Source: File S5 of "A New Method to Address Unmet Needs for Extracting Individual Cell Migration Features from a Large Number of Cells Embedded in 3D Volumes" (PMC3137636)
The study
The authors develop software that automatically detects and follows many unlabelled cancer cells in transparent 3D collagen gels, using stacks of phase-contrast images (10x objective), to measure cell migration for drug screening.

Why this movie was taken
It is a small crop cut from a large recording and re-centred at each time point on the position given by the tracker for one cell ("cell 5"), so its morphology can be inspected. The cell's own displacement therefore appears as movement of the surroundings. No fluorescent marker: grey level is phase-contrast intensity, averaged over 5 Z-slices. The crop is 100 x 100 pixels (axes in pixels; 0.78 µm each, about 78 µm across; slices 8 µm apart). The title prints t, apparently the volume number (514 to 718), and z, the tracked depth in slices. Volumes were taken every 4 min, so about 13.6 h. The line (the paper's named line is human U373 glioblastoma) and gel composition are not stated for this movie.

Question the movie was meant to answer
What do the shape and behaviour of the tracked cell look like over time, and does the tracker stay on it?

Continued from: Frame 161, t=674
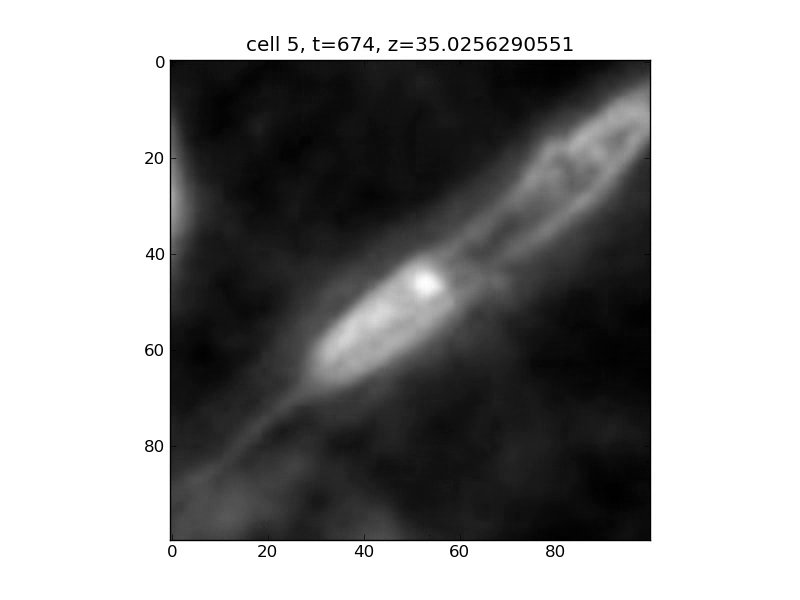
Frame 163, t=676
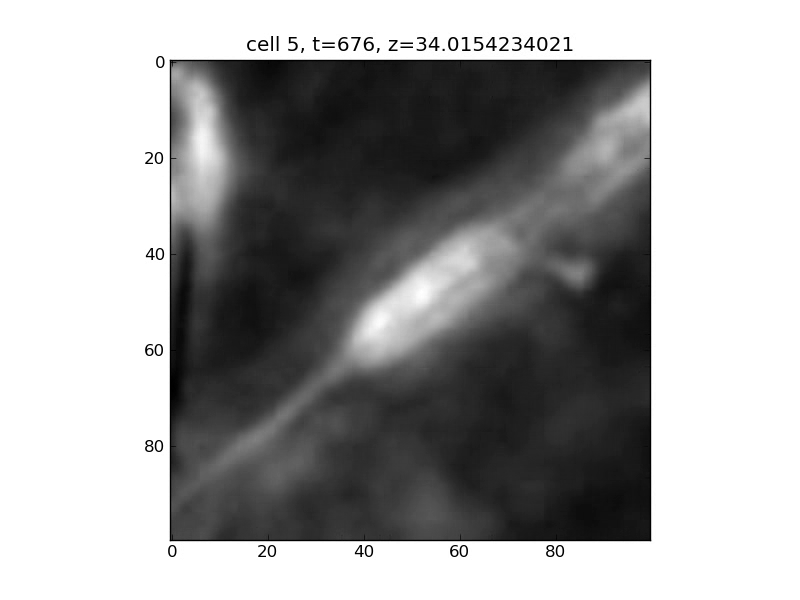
The tracked cell stays anchored over these 8 min while a small, knob-tipped side protrusion grows where its rear meets the follower. The knob begins as a faint smudge, sharpens in the first 4 min at unchanged tracked depth, and ends roughly 5 µm farther out than the movement shared by the cells would carry it, with a thin stalk pointing back to the junction. This could be an actin-driven protrusion testing a new path. It could belong to either cell, because the boundary between them is unresolved.

The body changes little until the depth falls one slice in the last 4 min. Then the rear lump is no longer distinct, the rear looks longer and the front process is clearer, so re-extension is possible but focus may explain it. That makes the earlier rounding up less certain as lasting retraction.

Both cells and the side neighbour shift together by about 8 µm: the tracker slides back toward the front process, more than reversing its previous step, and remains on the cell.

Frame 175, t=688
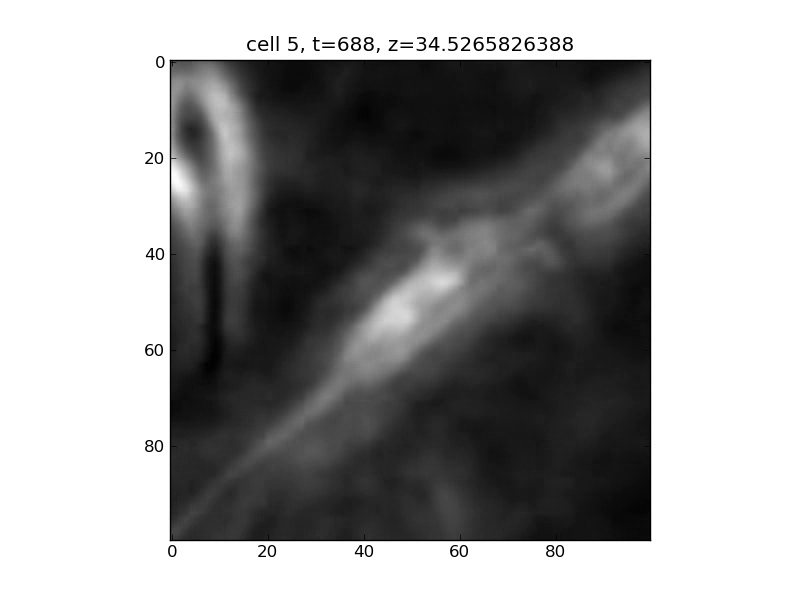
The tracked cell gives up one side protrusion and makes another on the opposite flank, without clear travel. The knob at its rear junction fades in the first 16 min, although a 0.5-0.7 slice depth rise may contribute. A bead appears briefly on the front process, then spreads and disappears, perhaps a small packet of cytoplasm passing along it.

The later changes occur at unchanged tracked depth, so they are more secure. In 8 min the rear half of the body dims and becomes lumpy, while a round knob about 5 µm wide appears beside it. The knob then lengthens into a bent arm joined to the flank and shrinks to a faint stub by the end. A pressure-driven bleb, or an actin protrusion that failed to anchor, would fit. A faint hook also appears near the lost knob's site.

The follower's bright end comes several micrometres closer over the last 32 min, but contact remains unresolved. The straight front process persists, and the tracker stays on the cell.

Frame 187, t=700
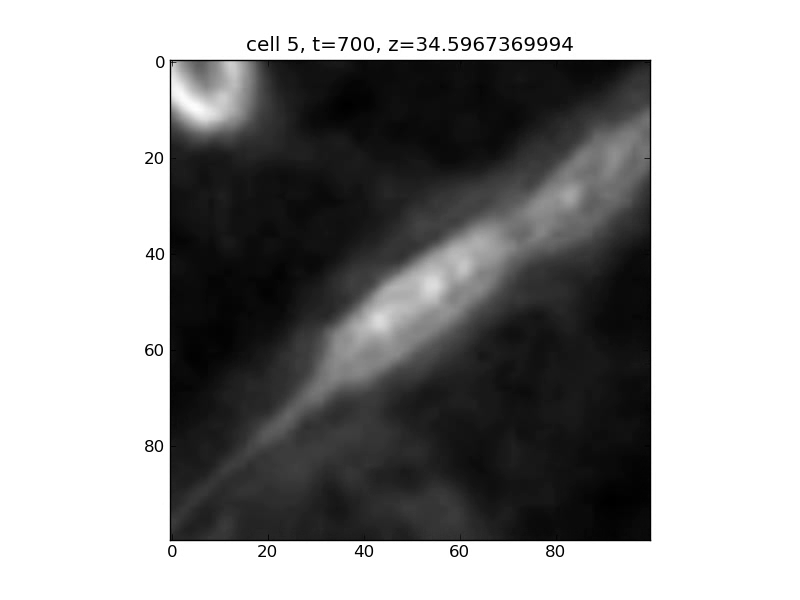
The tracked cell gathers its ragged rear into a smooth spindle while the follower closes the remaining gap. In the first 16 min the lumpy rear fills in and the hook and side stubs near the junction are lost, leaving a bright body about 35 µm long with several granular spots. This fits short protrusions being withdrawn as cortical tension evens the outline, and shows that the earlier rear shortening was not lasting. The follower's bright end advances several micrometres until only a narrow neck separates the bodies. They now look end to end, but this resolution cannot show whether their membranes touch or adhere.

The sharpest event is in the side neighbour. Its paired processes shorten slowly for 40 min, then in the last 8 min they vanish and its blunt end draws back about 20 µm, at unchanged tracked depth and with the tracked cell nearly still. Sudden adhesion loss with contraction would fit; rounding before division is only a guess.

The tracked cell keeps its straight front process without clear travel, and the tracker stays on it.

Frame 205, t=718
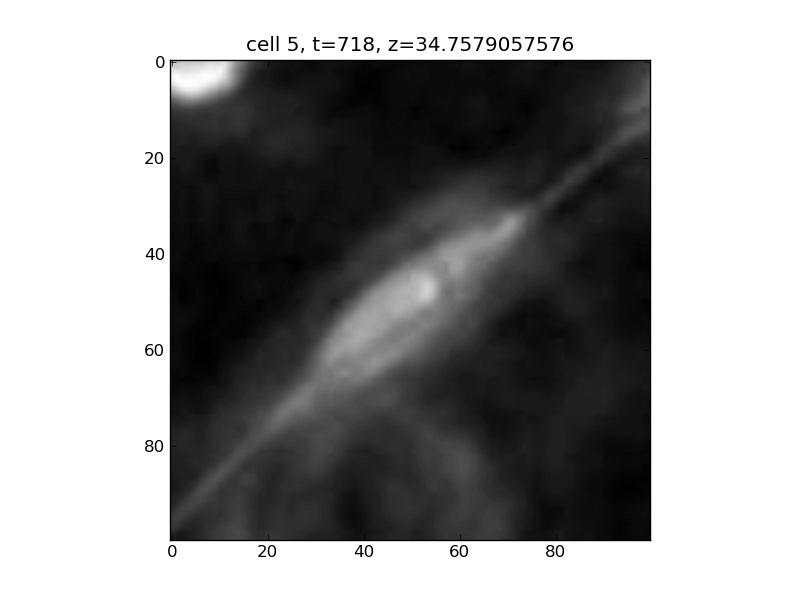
The follower reverses and backs away along the line it came in on, so the close approach was temporary. It first sends a bright, granular lump right up to the tracked cell's rear, within 12 min. From about t=704 it withdraws by some 25 µm relative to the tracked cell; over the last 36 min, at unchanged tracked depth, the neck thins into a straight strand, growing from roughly 5 µm to over 20 µm. The tracked body stays nearly still, so the follower does most of the parting. This repeats the earlier separation and return of the same two bodies. Contact-triggered retraction is possible, but so is simple shuttling along an aligned track or a shared tether; membrane contact was never resolved.

The strand stays straight, and the tracked cell's rear sharpens from a blunt end into a pointed tip by the end, suggesting tension through a tether, though which cell owns it remains unclear. A small side spur flickers on the tracked cell's front process early on and is lost, while the process itself persists.

The side neighbour briefly puts out a faint fringe near t=705-708, then its bright, blunt end draws back again by about 8 µm in 4 min at constant depth. It does not rebuild lasting processes, and no division of it is seen. The tracker ends on the front body.

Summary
The tracked cell is an elongated, bipolar cancer cell that behaves like a mesenchymal migrator: long processes probably grip the gel while contraction, which is not visible here, shifts the body between them. For about the first 6 h (t=514-603) it stays nearly in place. An early slide toward one process (t=519-523) is lost again by t=533, and short, knob-tipped side protrusions come and go within minutes. Its largest move follows (t=603-614): both body ends advance about 14 µm toward the beaded process. The outline becomes two-lobed at the same time, the tracker jumps onto the leading lobe (t=614-615), and a dim waist deepens until two bodies are joined only by a thin strand (t=615-655). The tracked front body settles as a compact spindle behind one straight process. The rear body returns along the same line (t=655-669), comes nearest around t=700-704, and backs away by t=718, leaving a straight strand. The front body makes no clear headway meanwhile, though without fixed gel particles late net travel is uncertain.

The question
The movie answers this partly. Shape is clear: a spindle throughout (t=514, 595, 718), changing mainly by short-lived protrusions and by the split into two bodies. Identity is not. The tracker stays on the front body after t=615, even with a similar follower close behind, but that body is only one of two that came out of the outline followed before. Position is also less reliable: jumps of about 16-20 µm within the outline (t=598-603, 614-615) would register as false or exaggerated migration. Depth changes of one to three slices alter the averaged outline, so some shape changes are uncertain. The crop cuts off both ends, the nucleus is unidentified, and gel particles for measuring displacement are in view only until t=614.

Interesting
1. One outline becomes two bodies that part, meet and part again (t=603-718). I am confident that the follower is the rear of the earlier outline, but not of what it is: two cells that had overlapped, daughters of a division, or one cell with two cytoplasmic masses. No rounding is seen, yet elongated cells in 3D collagen can divide along their long axis without rounding fully [PMC4872764]. Chromatin and membrane labels would decide, and would also show whether the late retreat follows contact.

2. The large move comes after hours of anchorage (t=603-614), with the far end drawing in as the front advances, suggesting that release of the far end helps set the pace. The displacement is fairly secure; the mechanism is a guess, and the split into two lobes complicates it. Fluorescent adhesion and nuclear markers with traction imaging, plus myosin inhibition, would test it.

3. The side neighbour's paired processes vanish and its end draws back about 20 µm between two volumes, about 4 min (t=698-699); a brief, faint re-extension (t=705-708) is lost too. Adhesion loss with contraction is plausible; no division is seen, and death or mitotic arrest remain open. I am confident of the collapse, not its cause. A wider crop with chromatin and viability reporters would distinguish these.

